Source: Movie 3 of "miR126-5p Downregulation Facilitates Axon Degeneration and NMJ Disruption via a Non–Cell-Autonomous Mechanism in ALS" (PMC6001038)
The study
The authors grow mouse motor neurons and muscle cells in separate compartments of a microfluidic chamber, joined by narrow parallel microgrooves, and test how muscle cells carrying ALS-linked mutations affect motor axons.

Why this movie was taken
It is the mutant-muscle condition of a coculture assay; a companion movie uses myocytes from littermate controls. Ventral spinal cord explants from healthy HB9::GFP mouse embryos (about E12) sit in the proximal compartment. Primary myocytes from the gastrocnemius muscle of presymptomatic adult (P60) SOD1 G93A mice were plated in the distal compartment, towards the top of the image, about 7 days earlier. Green is GFP driven by the motor neuron-specific HB9 promoter, so it shows motor axons; no marker for the myocytes is mentioned. The view is the microgroove compartment, one panel. Recording began once axons reached the grooves; the text says 16 h, and the printed clock runs from 0 to 745 min in the frames seen. Frame interval is not stated. Scale bar 50 µm.

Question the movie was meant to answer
How do healthy motor axons in the microgrooves behave over several hours when SOD1 G93A myocytes are in the distal compartment?

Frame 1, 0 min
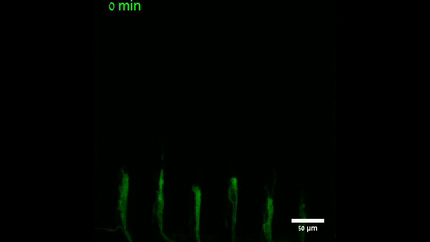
Healthy motor neurons in the spinal cord explants have sent axons into the microgrooves and are growing toward a muscle compartment they have not reached. HB9-driven GFP fills these axons, whereas the SOD1 G93A myocytes are unlabelled and lie beyond the grooves, so the dark space ahead means no detectable motor axons, not absent muscle.

A motor axon advances through its growth cone, where actin drives exploratory filopodia and lamellipodia, adhesion gives traction, and microtubules consolidate the new length behind. In normal development, muscle supplies trophic and attractive factors as well as repellents such as semaphorins, and the tip's advance, pause or retraction reflects their balance. Because only the muscle carries the mutation, the assay asks whether diseased muscle alone can change healthy axons, presumably through secreted factors while the two remain apart; attributing any effect to the mutation needs the littermate-control movie.

At 0 min, axons occupy six grooves, apparently as bundles, bending as they enter from the explant side and reaching very roughly 50–100 µm inside. Some fronts are blunt, while faint, thin processes lead others, probably pioneer axons or growth-cone extensions. The shafts look continuous, without obvious fragmentation, but one frame cannot show whether the tips are advancing, stalled or withdrawing.

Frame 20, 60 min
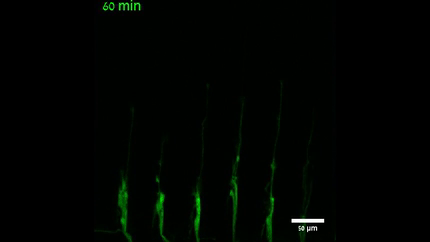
Healthy motor axons are growing quickly toward the mutant muscle, but mainly as a few leaders: one thin axon, or a few, runs ahead in each groove while most of the bundle lags behind. Between 30 and 60 min, the leader in the third groove from the left gains about 60 µm, roughly 2 µm/min and slowing toward the end. This sustained extension supports the earlier reading of the faint processes as pioneer axons, and some tips are slightly widened, like growth cones.

Other axons withdraw. In the fourth groove, a blunt front advances about 65 µm by 30 min, then breaks up and falls back as a thin axon continues forward. The second groove's bundle also retreats, and its leader gains little. Neighbours in one groove should meet similar diffusible cues, so opposite behaviour probably reflects differences in adhesion, receptors or cytoskeletal state. Thus SOD1 G93A muscle does not block outgrowth here; the continuous leading shafts suggest dynamic growth and retraction, not degeneration.

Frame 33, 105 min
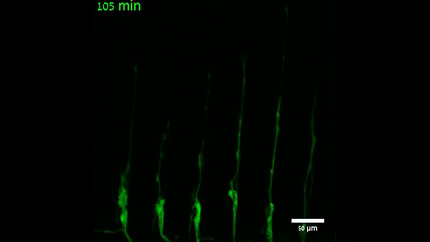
Second-wave motor axons are now following some of the leaders, so outgrowth toward the mutant muscle is no longer just a few pioneers. In the third to sixth grooves, brighter fronts or swellings move up paths the leaders had marked. GFP has probably increased there because more axons, or thicker ones, occupy the shaft, since new HB9-driven synthesis would be slow to show. Followers probably use the leader's membrane as an adhesive track. In the fourth groove, separate strands join into a Y whose junction shifts back toward the explant, as if adhesion were zippering the axons together.

Leaders still differ. The fifth groove's gains about 110 µm at a fairly steady 2.5 µm/min, while the third's pauses for about 30 min and then creeps on, so its earlier slowing was a reversible stall. The dense bundles near the entrance mostly hold position or recede slightly. No lasting collapse or fragmentation of the leaders is evident.

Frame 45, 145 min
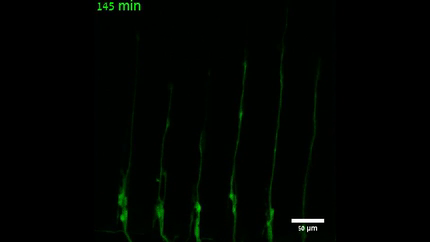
Outgrowth is being renewed from behind: the stalled second-groove leader has restarted, and followers are catching up with leaders elsewhere. The second-groove tip holds until about 115 min, then gains about 50 µm at 1.5–2 µm/min, with a follower swelling climbing behind it at a similar pace. By 135–145 min, another process loops up beside it from the entrance bundle, so bundles that seemed stalled still send out axons. A restart like this probably reflects renewed traction and microtubule entry at the growth cone.

In the fourth groove, a follower nears the leader's tip, which has barely advanced. The strands of its Y draw together and the sixth groove's side strand merges, supporting zippering, in which axon–axon adhesion competes with tension along the shafts (shown in cultured olfactory axons, PMC5478281). From about 140 min a bright swelling splits off the fourth groove's follower and starts back toward the explant, either an axon letting go or a packet of axoplasm.

The third leader shows that a leader can withdraw and recover: its tip falls back about 35 µm between 105 and 120 min, then regrows to its former position by 145 min as its distal shaft stays very faint. Meanwhile a follower advances about 35 µm behind it. The fifth leader reaches the edge of view, so its progress is unknown.

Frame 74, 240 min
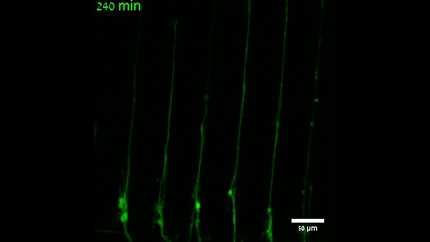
Healthy axons continue to grow toward the SOD1 G93A muscle, while swellings travel both ways along shafts already laid down. In the sixth groove, the leader gains roughly 50 µm by 175 min and leaves the view by 190 min. Bright beads then appear along its shaft, but they move separately over tens of micrometres, some toward the muscle and later back, and a thin continuous shaft links them. Mobile beads fit followers' tips, cargo or shifting axoplasm better than a degenerating axon, in which beads would be expected to stay in place; rapid, reversible varicosities can also follow mechanical stress, at least in central neurons (PMC7886671).

In the fourth groove, a swelling runs about 120 µm back toward the explant between 140 and 170 min, at roughly 4 µm/min, and stops near the Y junction. The shaft beyond it stays intact, so this is probably one follower withdrawing, or axoplasm moving, amid general outgrowth.

Elsewhere outgrowth prevails. The third leader gains about 95 µm by 190 min, completing its recovery from the earlier setback. Its follower stalls and bends, then advances and straightens, probably as tension returns. The second leader slows to about 0.5 µm/min, then speeds up after a follower nears its tip and the growth cone widens, perhaps through added traction. Leaders in grooves one, three, four and five also extend beyond view.

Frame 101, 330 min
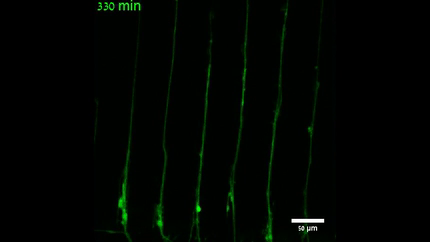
Successive waves of healthy motor axons keep growing toward the SOD1 G93A muscle, but the first swellings near the muscle side are turning back by the end of this interval. In the sixth groove a follower climbs through the beaded stretch at roughly 2 µm/min, leaving a continuous shaft behind. The beads keep moving and partly merge instead of spreading, so degeneration there is unlikely. A distal bead in that groove advances until 310 min, then falls back about 60 µm by 330 min, at about 3 µm/min.

In the third groove, the follower surges at nearly 3 µm/min to 255 min, slows below 1 µm/min after about 270 min, then gains another 40 µm or so by 320 min and begins to slip back; another closes in behind. Followers also climb the fifth groove, while a swelling near its far end starts back from about 320 min. The second-groove leader restarts after 255 min and leaves view by 300 min. Its paired strands merge, again consistent with zippering.

The fourth groove shows a local loss: its thin side strand, looped between entrance and junction until 320 min, ends in a bulb by 325 min. It has probably detached or broken under tension and recoiled, while the neighbouring shaft stays intact.

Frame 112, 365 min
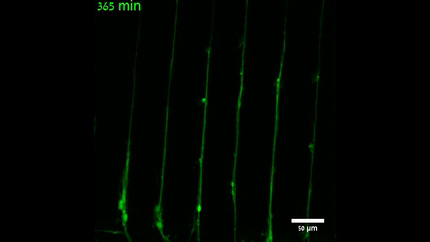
Several follower axons have switched from growth to withdrawal. In the fifth groove, a bulbous front falls back about 110 µm toward the explant, speeding up from a slow start to roughly 4 µm/min. Two swellings in the third groove also retreat by about 50 µm each, and the sixth groove's lower swelling recedes about 25 µm, mostly late. A thin, continuous shaft remains beyond each swelling, so followers are probably peeling back along intact leaders, with actomyosin contraction outweighing adhesion and microtubule support. This is retraction, not fragmentation.

Near-simultaneous retreat in separate grooves hints at a shared cue, perhaps a muscle-derived repellent such as a semaphorin, though imaging stress is possible and the control is needed. The response is not uniform, even within a groove: the fourth groove's front largely holds, the third's thick front still advances about 25 µm, and the sixth's upper swelling climbs until about 350 min before slipping back. Followers therefore seem to decide individually, or meet the cue at different distances from the muscle.

The fourth groove's broken side strand draws its bulb distally into the shaft, supporting release and recoil. The second groove's bent shaft straightens, probably under tension. The leaders' tips remain out of view.

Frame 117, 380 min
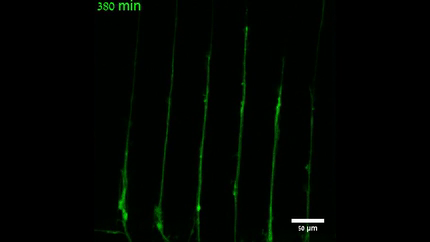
Withdrawal has spread to leading shafts in groove five, while in groove four thicker axons come back from beyond view along a thin leader that stays extended. Groove four's thick shaft, continuous beyond view until 370 min, ends in a bright bulb by 375 min that withdraws nearly 30 µm in 5 min. Such speed suggests released tension plus actomyosin contraction, and the bulb probably collects withdrawn membrane and cytoskeleton. Dots ahead of it sit on a much fainter shaft that still reaches out of view, so they are more likely swellings or other ends on that leader than fragments of a broken axon.

The fifth's distal shaft dims and its end comes into view, leaving a tapering tip, while its swelling falls back 35–40 µm and the shaft behind thickens, as if withdrawn axon were accumulating there. The sixth groove's swellings recede roughly 30–45 µm, and the third's front about 10 µm.

Thin shafts persist in every groove except the fifth, so defocus is unlikely. Leaders are therefore no longer uniformly intact, but only groove five has clearly lost its own; whether muscle signals drive this remains unresolved.

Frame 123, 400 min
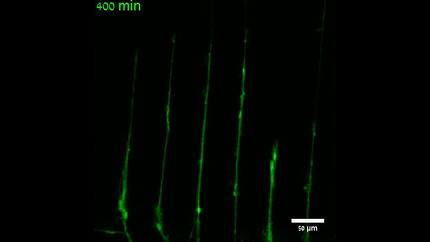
Long leading axons are now collapsing back in grooves one and two, so withdrawal is widespread. Groove one's end enters view by 395 min and falls back about 35–40 µm in the next 5 min. Groove two's retreats at least 45 µm between 395 and 400 min, and its shaft buckles, as if tension were lost. Such speed suggests distal adhesions released, or the axon broke beyond view, with elastic recoil added to actomyosin contraction.

Groove five's end loses about 125 µm in two bursts. Between them it nearly pauses and fans out like a growth cone, perhaps briefly re-adhering, then shows two staggered ends, so at least two axons withdraw. Followers retreat about 60 µm in groove four and 30–50 µm in six.

Groove three's front holds, and leaders persist in grooves three, four and six. In groove four the thin leader still reaches beyond view, and the dots ahead of the retreating bulb move back along it, so several axons or swellings are peeling away at different positions. Near-synchrony suggests a shared trigger, still unidentified.

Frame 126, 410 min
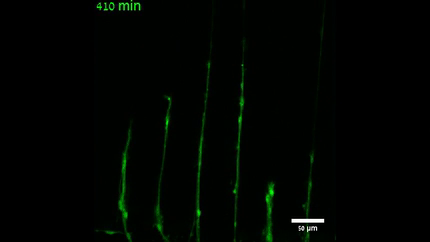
Widespread withdrawal of healthy motor axons continues, and it looks more like sustained contraction than a single snap. Groove one's end falls back about 105 µm and groove two's about 90 µm, only slightly slower in the second 5 min; elastic recoil alone should fade quickly, so the emphasis placed on it at 400 min now looks too strong. Actomyosin contraction, with microtubules sliding or disassembling, probably drives most of the shortening. Groove two's end bends into a hook, suggesting slack or a brief snag.

Groove five's paired ends retreat about 65 µm as the shaft thickens, consistent with withdrawn membrane and cytoplasm accumulating. In groove four, distal swellings move back 35–40 µm but proximal ones only about 10 µm, so the follower bundle shortens and compacts, while a mark on the thin leader beyond it shifts only a few micrometres. Groove six's front loses about 40 µm, groove three's about 15 µm.

Entrance bundles stay in place, ruling out drift. Thin leaders persist in grooves three, four and six, and the shortening axons show no obvious fragmentation.

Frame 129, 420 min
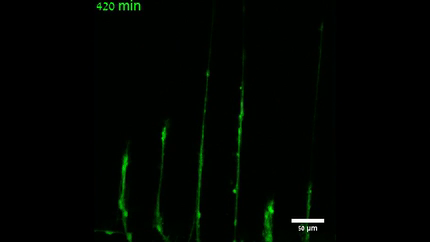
Withdrawal is still spreading but is slowing where axons have already shortened most. Groove six's leader has now released or broken beyond view: its end appears by 420 min, having retreated at least 35 µm in 5 min, while its follower loses nearly 50 µm. Long leaders persist only in grooves three and four.

The ends in grooves one and two fall back only about 30–35 µm over 10 min, roughly a third of their previous rate, and groove five's about 25 µm. Groove one's tapering tip is drawn into a dense front that barely moves, and groove two's hook straightens as its end compacts. Probably the thick, well-adhered bundle resists further contraction; fading elastic recoil is also possible, so the 410 min note may have discounted it too far.

Groove four's distal dot moves back about 35 µm, its middle swellings about 20 µm, and its side bulb near the entrance not at all. The follower bundle is therefore compacting toward an anchored base, without obvious fragmentation, along a leader whose own mark moves only about 5 µm.

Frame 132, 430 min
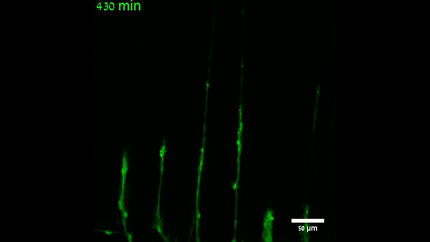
Healthy axons are still withdrawing, with groove six's released leader now by far the fastest. Its end falls back about 60 µm in the first 5 min but only about 30 µm in the next, a decay that fits elastic recoil giving way to slower actomyosin contraction or drag from the substrate. Its faint shaft remains, with no obvious fragmentation, and its follower retreats about 30 µm.

The ends in grooves one and five slow to about 15 µm over 10 min, supporting resistance from compacted, adherent bundles, but groove two still loses nearly 30 µm.

In groove four, the distal thickened shaft retreats about 35 µm and the middle swellings 10–20 µm, while the bulb shifts slightly the other way and the shaft kinks there. The bulb may therefore mark a local centre of compaction rather than the fixed anchor implied earlier. Groove three's distal swelling now retreats nearly 20 µm and its shaft thins, so its relative stability is weakening, although both grooves' thin leaders still reach beyond view.

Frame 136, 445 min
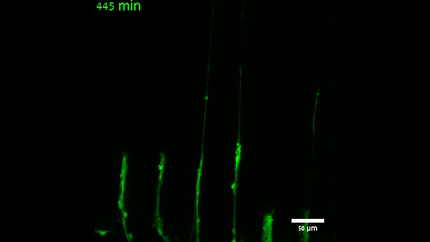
Healthy axons are now withdrawing most strongly in groove four, while several earlier retreats are nearly spent. There, the thickened front falls back about 55 µm in 15 min (nearly 4 µm/min) toward a side bulb that barely moves, so this segment roughly halves in length and becomes denser. A thin leader still reaches beyond view, and its faint marks shift much less. This again fits followers peeling back along a largely stable leader. The bulb again behaves like an anchor, perhaps a local adhesion site.

Groove three's distal swelling and thick front also retreat, by about 15–20 µm, and groove two's end by about 20 µm. Groove one's moves only about 5 µm.

Groove six's released leader has almost stopped, consistent with exhausted recoil or renewed adhesion. Its proximal shaft has faded almost below detection, so thinning or an undetected break are both possible; no fragments are evident.

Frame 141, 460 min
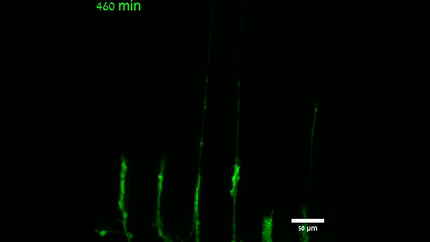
Healthy axons are still shortening, and retraction has resumed in groove six. Its leader's end barely moves until 450 min, then falls back about 20 µm over the next 10 min, leaving a faint trail that may be a retraction fibre. Elastic recoil should not restart on its own, so renewed actomyosin contraction or another adhesion release is more likely; the 445 min "exhausted recoil" was only a pause. Its proximal shaft is again faintly traceable, which favours thinning over a break.

In groove four, the thickened front slows to about 2 µm/min, losing roughly 32 µm, and the bulb itself yields about 9 µm. The leader's marks move back about 20 µm near the front but only 7 µm farther out. The leader is therefore less stable than I said; it may be dragged proximally and stretched from a distal hold, or the marks may travel along it.

Groove three's front and swellings retreat 15–20 µm, and a new bead appears on the thinned shaft ahead of the front, probably residual axoplasm. Grooves one and five nearly hold.

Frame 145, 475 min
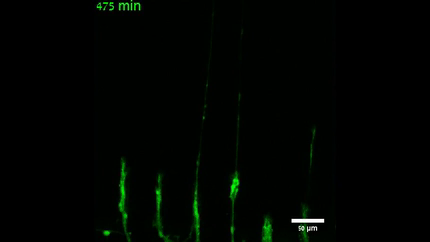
Healthy axons are still shortening, and withdrawal has picked up again in grooves two, three and six. Groove two's end and the bright node behind it fall back together by about 25 µm over 15 min, so contraction probably pulls this segment back as a unit. Groove six's leader loses about 30 µm, mostly after 465 min, while the follower front below holds; this supports renewed contraction or stepwise adhesion release.

In groove three, the swelling ahead of the thick front moves back about 30 µm, but marks farther out only 8–15 µm. The thin shaft is therefore probably stretching from a distal hold, although swellings could also be travelling along it.

Groove four's front slows to about 1 µm/min, while both leader marks retreat 16–20 µm. The distal hold proposed at 460 min is thus yielding, if the marks report shaft movement. A swelling also appears on its proximal shaft, perhaps redistributed axoplasm or a new follower. Grooves one and five nearly hold.

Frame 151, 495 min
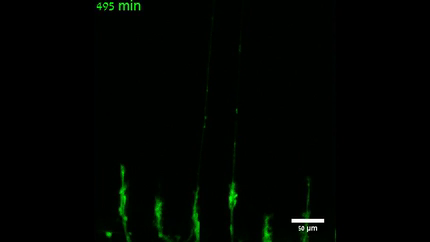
Healthy axons are still shortening, with groove six's leader again the fastest: its end falls back nearly 80 µm in 20 min, about 30 µm of that in the first 5 min and then at roughly 3 µm/min. Adhesion release followed by sustained contraction fits this better than recoil alone. Its follower front loses only about 13 µm, so the two are nearly meeting.

Groove two's end retreats about 37 µm into a shorter, thicker stump, which weakens my 475 min idea that this segment moves as a unit.

In groove three, the swelling near the front moves back about 37 µm, but more distal marks only 8–17 µm, again consistent with stretching from a distal hold. In groove four, by contrast, two widely spaced leader marks shift by a similar 23–25 µm, supporting a yielding hold. The dense front and bulb there retreat together by about 16 µm, so shortening has moved into the shaft behind the bulb, which no longer acts as an anchor.

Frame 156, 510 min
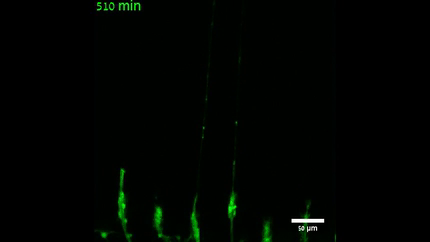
Healthy axons are still shortening, but the pull now reaches farther along the two remaining leaders. In groove three, marks near the front and midway out retreat 14–16 µm and the most distal one about 10 µm, nearly matching the thick front's 13 µm, so the distal hold I inferred there is yielding. In groove four, the outer marks move back 17–19 µm with the dense front (about 15 µm). The swelling nearest the front covers almost 30 µm and closes in on it, which fits axoplasm or a follower sliding along the leader as well as the leader itself retracting.

Groove six's leader loses about 35 µm, mostly in a burst between 500 and 505 min, while its follower barely moves, again suggesting stepwise adhesion release. Groove two retreats about 14 µm, and grooves one and five about 7 µm.

Near groove one's entrance, a GFP-positive body shifts sideways about 8 µm and spreads thin processes, perhaps a growth cone, so motility is not lost everywhere.

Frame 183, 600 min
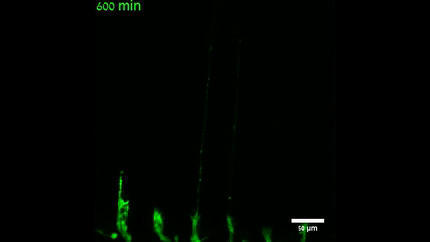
Healthy axons are still shortening, and the last two long leaders, in grooves three and four, are now being reeled in almost as whole shafts. Groove three's marks move back roughly 70–85 µm in 90 min, and two widely spaced marks in groove four 104–114 µm, largely keeping their spacing. Cargo or followers sliding along a fixed shaft should scatter more, so this favours leader retraction; the distal holds inferred earlier have evidently given way. The dense fronts retreat only about 26 and 37 µm, so leader shaft is probably being drawn into the bundles. Groove four's marks slow from about 1.7 to 0.9 µm/min. Distal shafts fade near the edge of view, leaving the positions of their tips uncertain.

Groove six loses another 35 µm or so, while ends one and two nearly hold. Groove one's bundle loosens into a lattice of looping strands, perhaps slack axons separating. The nearby GFP-positive body moves about 15 µm toward it, trailing a process.

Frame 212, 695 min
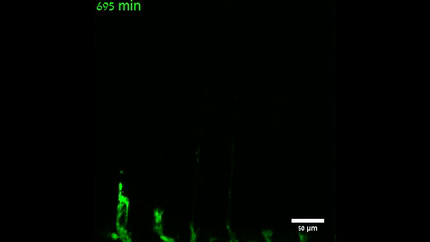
The last long leaders are retracting, and no detectable axon in grooves three and four now spans the field. Groove three's distal marks fall back about 165 µm, speeding from under 1 µm/min to roughly 3 µm/min between 645 and 660 min, then slowing below 1 µm/min. Groove four's middle mark moves about 100 µm, slowing until 660 min before reaching about 1.6 µm/min. Such independent bursts suggest local adhesion release plus contraction. Until 645 min, groove three's proximal and distal marks travel almost equally, so its beaded, fading shaft is probably thinning but still connected.

Both dense fronts retreat only about 15 µm and grow fainter, so leader shaft probably slides through them toward the explant; my 600 min idea of accumulation there looks incomplete.

Groove one's end pulls back about 15 µm, leaving a GFP-positive speck at its former tip, probably adherent membrane. Its bundle opens into a large loop, while groove two's end splays but holds. The GFP-positive body nearby stops advancing and its process fades.

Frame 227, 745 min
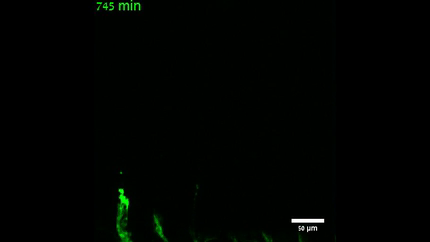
Healthy axons have now withdrawn almost completely from the grooves, and groove four's leader goes last and fast. Its detectable end falls back at about 3.5 µm/min until 705 min, then over 6 µm/min, reaching the entrance bundle by about 715 min. Speeding up as it shortens suggests the last adhesions failing under continued contraction. Groove three's distal marks instead move steadily at about 1.2 µm/min, about 58 µm in all.

The withdrawal now reaches the entrance bundles, which thin and recede in grooves three to six, so they are no longer the stable bases described earlier. Groove two's splayed end collapses into a taper. Groove one's tip retreats only about 8 µm and rounds into a bulb, while the speck ahead stays put, ruling out drift and supporting adherent membrane.

Overall, hours of outgrowth gave way to near-total retraction, mostly without obvious fragmentation. Only the littermate control can link this to SOD1 G93A muscle.

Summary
Healthy motor neurons extended axons toward unlabelled SOD1 G93A muscle, then withdrew nearly all of them. From 0 to about 320 min, thin leaders advanced at up to roughly 2–2.5 µm/min, with pauses, restarts and at least one temporary retraction. Followers climbed their shafts, probably using them as adhesive tracks, and axons came to span the field in all six grooves. Beads in one groove moved individually along a continuous shaft and did not spread.

From about 310–330 min the most distal swellings in three grooves turned back, and by 365 min follower fronts were retreating at up to about 4 µm/min. Leader ends re-entered the view in groove five by about 370–385 min, in one and two by 395–400 and in six by 420, while thin leaders in grooves three and four held out for hours longer. Retraction came in bursts and pauses, probably as actomyosin contraction outweighed adhesion and microtubule support, with elastic recoil adding to the fastest phases. Groove four's leader reached the entrance bundle by about 715 min. By 745 min only short bundles and faint remnants remained, with fronts in grooves one and two behind their 0 min positions. Obvious fragmentation was rare.

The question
The movie answers this largely as a description: with SOD1 G93A myocytes in the distal compartment, healthy axons first grow well, then retract almost completely. The 0 and 330 min frames show the outgrowth; 420 and 475 min show grooves reversing at different times; 745 min shows near-total withdrawal. The mutant muscle therefore did not prevent initial entry or growth.

The companion movie with littermate-control myocytes looks different: over about 535 min its axon fronts keep advancing, with only brief setbacks, and two shafts that already span the field stay in place. Its clock passes 330–535 min without the reversal seen here. This supports a link to the mutant muscle, but it is one recording per condition, the control has sparser axons and ends earlier, and matched light exposure is not stated. The muscle is invisible and leader tips left the view, so we cannot tell whether axons met myocytes before retracting.

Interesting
1. Reversal begins within tens of minutes across grooves, and distal followers turn back before leader ends reappear. A shared diffusible cue, such as a muscle-derived repellent, could explain this; so could imaging stress or a signal from the explant, though the control's steady growth makes general stress less likely. The timing is well supported, the cause is not. Test: image sparsely, omit muscle, add conditioned medium locally, and block candidate repellent receptors.

2. Followers climb leaders, merge with neighbours and later peel back along them; groove four's thin leader stays extended while thicker axons withdraw beside it. Axon–axon adhesion may thus shape both outgrowth and retraction, as in olfactory cultures where zippering reflects adhesion competing with tension (PMC5478281). I am moderately sure, because travelling swellings could instead be axoplasm or cargo. Test: label single axons sparsely in two colours, and block L1 or NCAM.

3. Axons here shorten toward the explant, whereas in the same study's movie of Sema3A added to distal axons they bead and break up in place. From 510 to 600 min the leaders' marks largely keep their spacing. This suggests contraction of connected shafts with stepwise adhesion release rather than degeneration. Other work links Sema3A-induced retraction to myosin IIA in the axon (PMC6275320), so a repellent could still be involved at a different dose or site. I am fairly sure for long segments, less so for faint, beaded ones. Test: inhibit myosin II, image microtubules and adhesions, sever shafts by laser to measure recoil, and inhibit SARM1 or caspases.

